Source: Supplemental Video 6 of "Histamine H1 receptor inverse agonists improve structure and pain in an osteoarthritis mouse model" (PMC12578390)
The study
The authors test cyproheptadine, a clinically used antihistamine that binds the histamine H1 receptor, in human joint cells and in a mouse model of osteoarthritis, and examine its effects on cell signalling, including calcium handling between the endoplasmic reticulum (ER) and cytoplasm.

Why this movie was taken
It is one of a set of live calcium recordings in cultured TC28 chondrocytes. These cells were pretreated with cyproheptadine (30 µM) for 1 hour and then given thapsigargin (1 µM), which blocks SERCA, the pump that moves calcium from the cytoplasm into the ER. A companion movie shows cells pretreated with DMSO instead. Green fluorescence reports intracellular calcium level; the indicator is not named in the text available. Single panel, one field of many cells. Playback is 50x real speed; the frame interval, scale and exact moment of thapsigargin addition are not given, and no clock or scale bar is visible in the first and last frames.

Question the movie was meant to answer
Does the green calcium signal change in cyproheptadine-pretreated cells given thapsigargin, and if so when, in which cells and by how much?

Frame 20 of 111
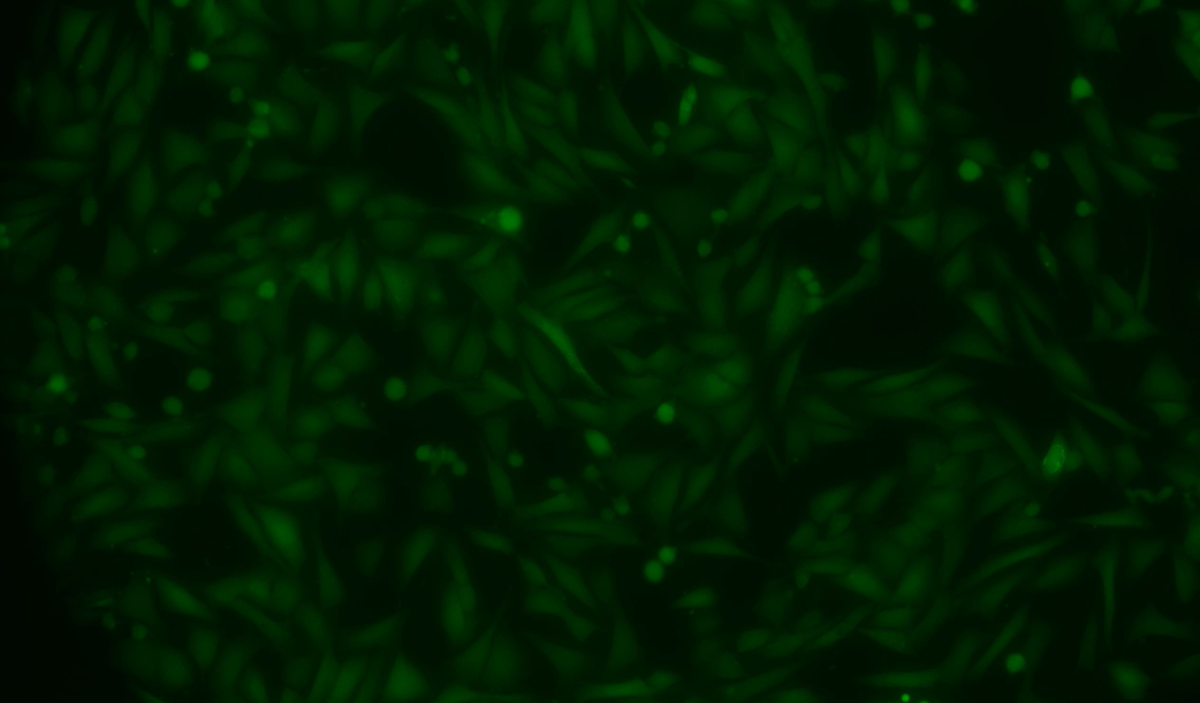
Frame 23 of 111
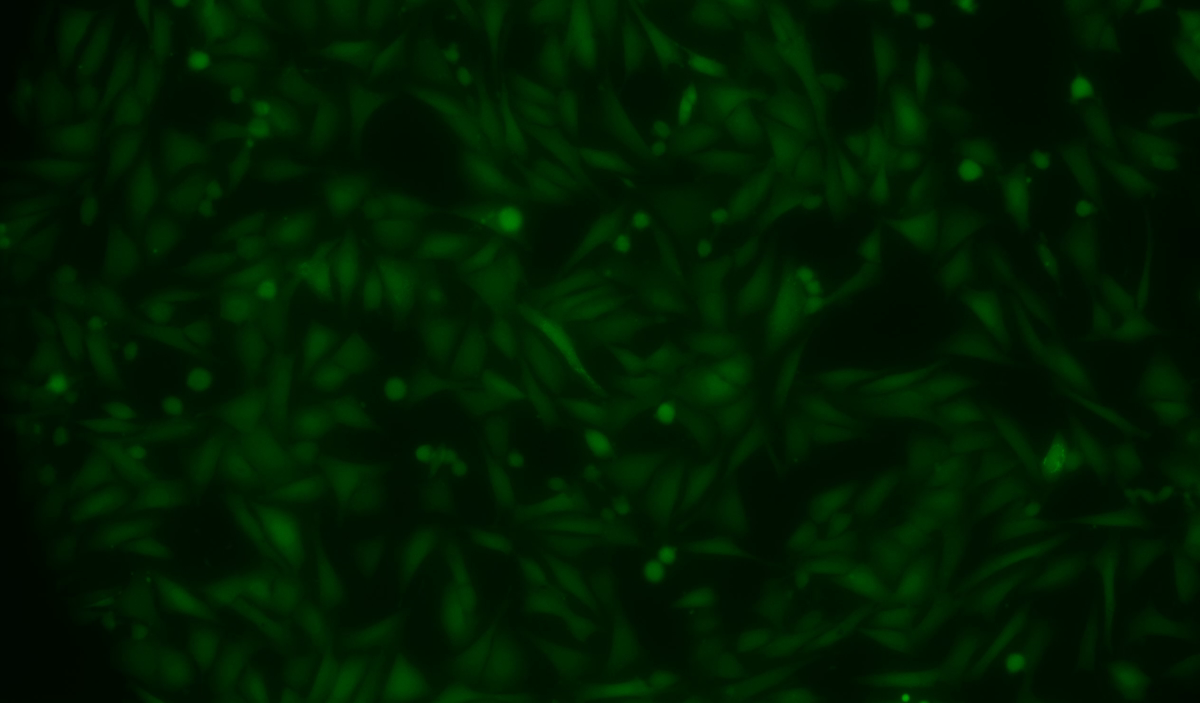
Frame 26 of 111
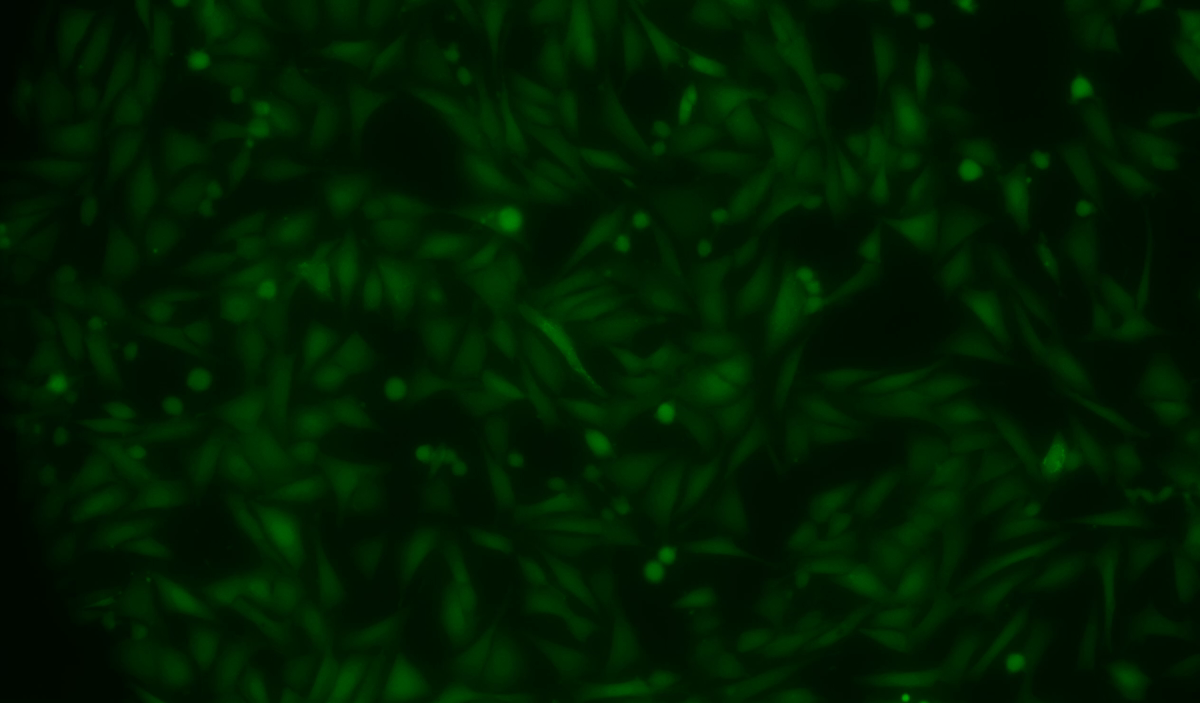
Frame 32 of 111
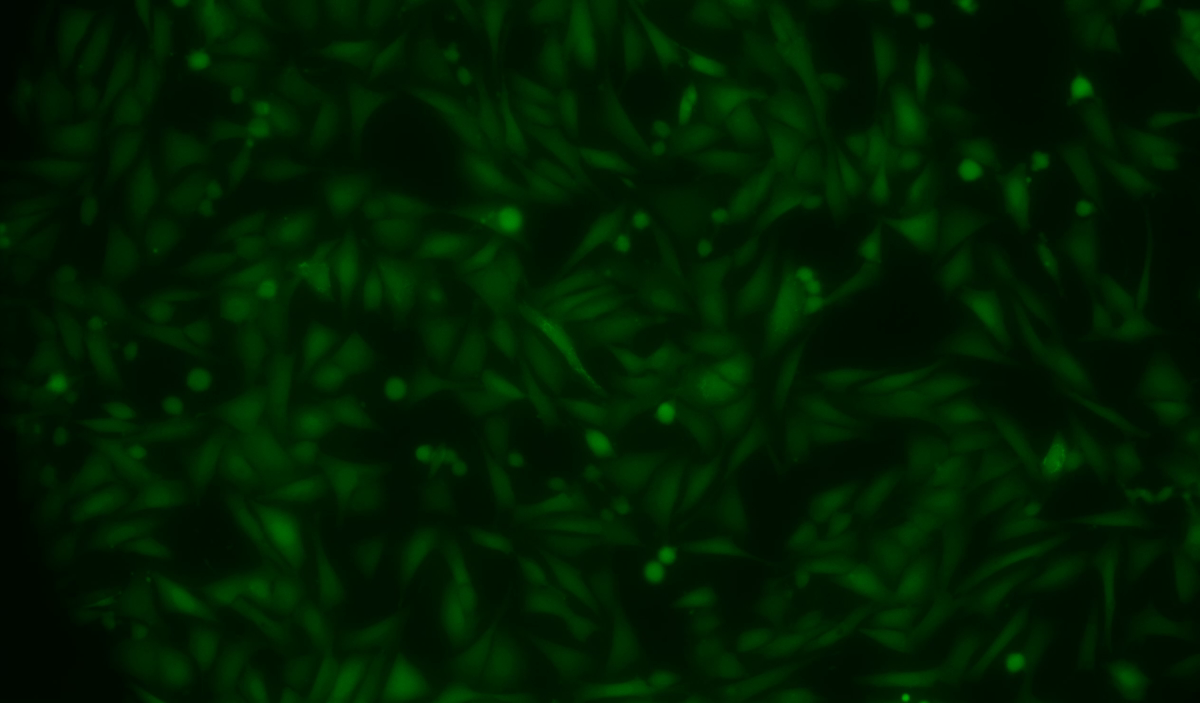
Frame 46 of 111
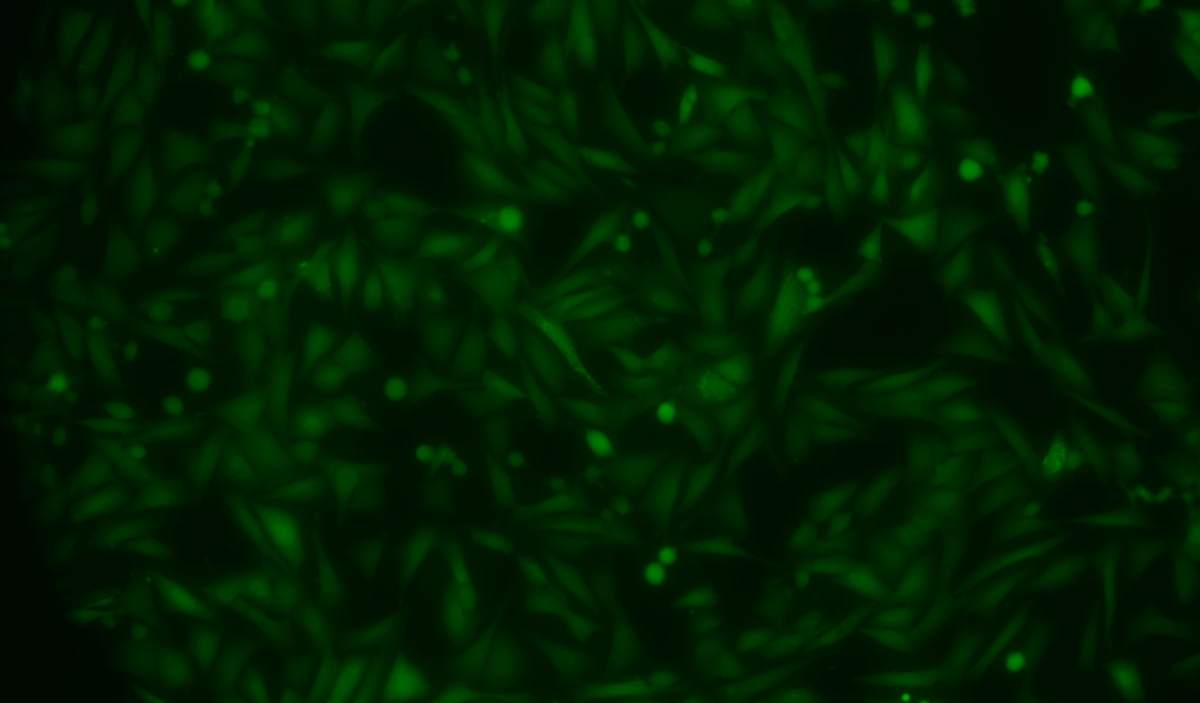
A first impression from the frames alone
The response has no plateau, which a smaller ER store alone does not easily explain. Seen: the typical cell rises by about a quarter to a third, then returns to its starting signal by about frames 91-105. By the notes, the DMSO-pretreated companion rises several-fold and keeps much of its gain at the end. So the two responses differ in shape as well as size. Established: thapsigargin that empties the ER should open store-operated entry, and the late plateau usually depends on that entry. Inference: a partly drained store would shrink the peak, but full depletion should still give sustained entry. The near-complete recovery therefore suggests weaker entry, stronger extrusion or incomplete SERCA block, perhaps on top of a reduced store. This shifts weight from the drained-store reading in the summary toward entry or extrusion.

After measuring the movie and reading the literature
Drug-treated cells' small calcium rise mostly fades
In cartilage cells pretreated with cyproheptadine, thapsigargin causes only a small calcium rise that on average fades to the starting signal within five minutes, but how completely it fades depends on correcting for a falling baseline, and its shape does not show which step of calcium handling the drug changes.

The experiments that would name a mechanism are absent: nothing I read in the paper separates calcium entry from release. What follows is about signal shape, from one well per condition.

Thapsigargin stops the ER taking back leaked calcium. Cytoplasmic calcium rises and, once the store is low, plasma-membrane channels should admit more. The first reader saw that in cyproheptadine-pretreated cells the rise is small and vanishes, and argued that a smaller store alone would leave a plateau.

The raw observation holds for the typical cell. Across 388 regions the median rises about 30%, returns to its start by frame 89 and ends slightly lower. It is not universal: 61 of 388 end more than 10% above baseline, clustered at upper right. The DMSO companion rises 2.8-fold and ends at 1.76-fold.

The reader's own test is to normalise each cell to its peak. Raw, only 44 of 299 drug-treated regions retain as much as the control median. But vehicle wells lose 8% and cyproheptadine-then-histamine wells 14%. Correcting by these curves raises the count to 70 of 317 and 119 of 338. Drug-treated cells retain less in 11 of 12 correction combinations. The twelfth, with local background, the drug-matched baseline and an assumed indicator calibration, reverses without significance (205 of 361 at or above the control median). Amplitude matching also fails to help: one bin overlaps and two small ones go the other way. The control is itself still falling at the end. So a shape difference is likely, but its size, and the claim of no remaining plateau, depend on correction.

Cause is untested. Less entry is plausible and the authors already state that cyproheptadine 'inhibited calcium influx', which they attribute to ER retention. Stronger extrusion is disfavoured because ionomycin transients decay similarly with and without the drug, although it was added concurrently. Cyproheptadine alone gives a transient of similar size that also fades (Fig. 6G), so prior release from the store remains possible. Shape alone cannot shift weight from store to entry.

Figure 6H already plots the result as a mean of three: the cyproheptadine trace crosses zero and ends slightly negative. Supplemental Figure 15 covers channel expression without ORAI or STIM. The nearest outside paper opened tests other approved drugs with calcium re-addition, the protocol needed here. What is left as new is a caution about baseline correction.

Verdict: real, already plotted, mechanism undecided.

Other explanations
1. Changed ER store or leak alone, about 30%. For: cyproheptadine alone gives a slow transient of similar size (Video 4, peak 1.44), compatible with partial release during pretreatment. Against: emptied stores should still open entry (established); the authors argue retention, not loss. ER calcium not measured in what I read.
2. Stronger extrusion, about 5%. Against: Fig. 7C ionomycin transients decay similarly with and without cyproheptadine, AUC not significant (n=3). Caveat: drug added concurrently, not 1 h before.
3. Incomplete SERCA block, about 5%. For: nothing direct. Against: 1 µM is normally saturating (established).
These three and the best reading are alternatives. Two measurement effects act on top of any of them:
4. Falling baseline makes recovery look complete: shown as a contributor. Videos 3 and 2 end 8% and 14% low; correction moves the Video 6 end to 1.03-1.11. Its cause (bleaching, dye loss or real calcium fall) is untested, and Video 2 contains histamine, so neither curve is a perfect control.
5. Indicator non-linearity exaggerates what the large Video 5 peak keeps: plausible. Median retained drops 0.47 to 0.28 (Video 3 correction) or 0.55 to 0.30 (Video 2), local background. Calibration constants are assumed.

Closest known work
Nearest: PMC12578390 (source, opened): same movie, averaged traces, inhibited influx stated. Left as new: only the single-cell peak-normalised comparison and its dependence on baseline correction, which is an analysis caution, not new biology.
PMC5643495 (opened): thapsigargin then calcium re-addition in RBL-1 cells; five approved drugs suppress store-operated entry. Same kind of effect, decisive protocol, different drugs; no cyproheptadine in the passages returned.
PMC3900701 (opened): 10 nM cyproheptadine lowers serotonin-enhanced ADP calcium signals in platelets; no thapsigargin.
PMC3402501 (opened): cites direct block of N- and L-type calcium channels by cyproheptadine, and reports sigma-1 action; not store-operated entry.
PMC9967976 (opened): ORAI review, no match.
Ten searches showed no other evident test of cyproheptadine on thapsigargin-evoked entry; the search covers open titles and abstracts only.

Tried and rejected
Drift, splice, saturation: too small to matter. Handling artefact: no rise in Video 2. Puncta as the source of the whole trace: the crude spot count also rises in Videos 5 and 4, so it largely follows brightness. Exponential asymptotes: Video 5 fits gave negative values with errors above 1, unusable. A paper on sigma-1 and store-operated entry, recalled from memory, could not be opened and carries no weight.

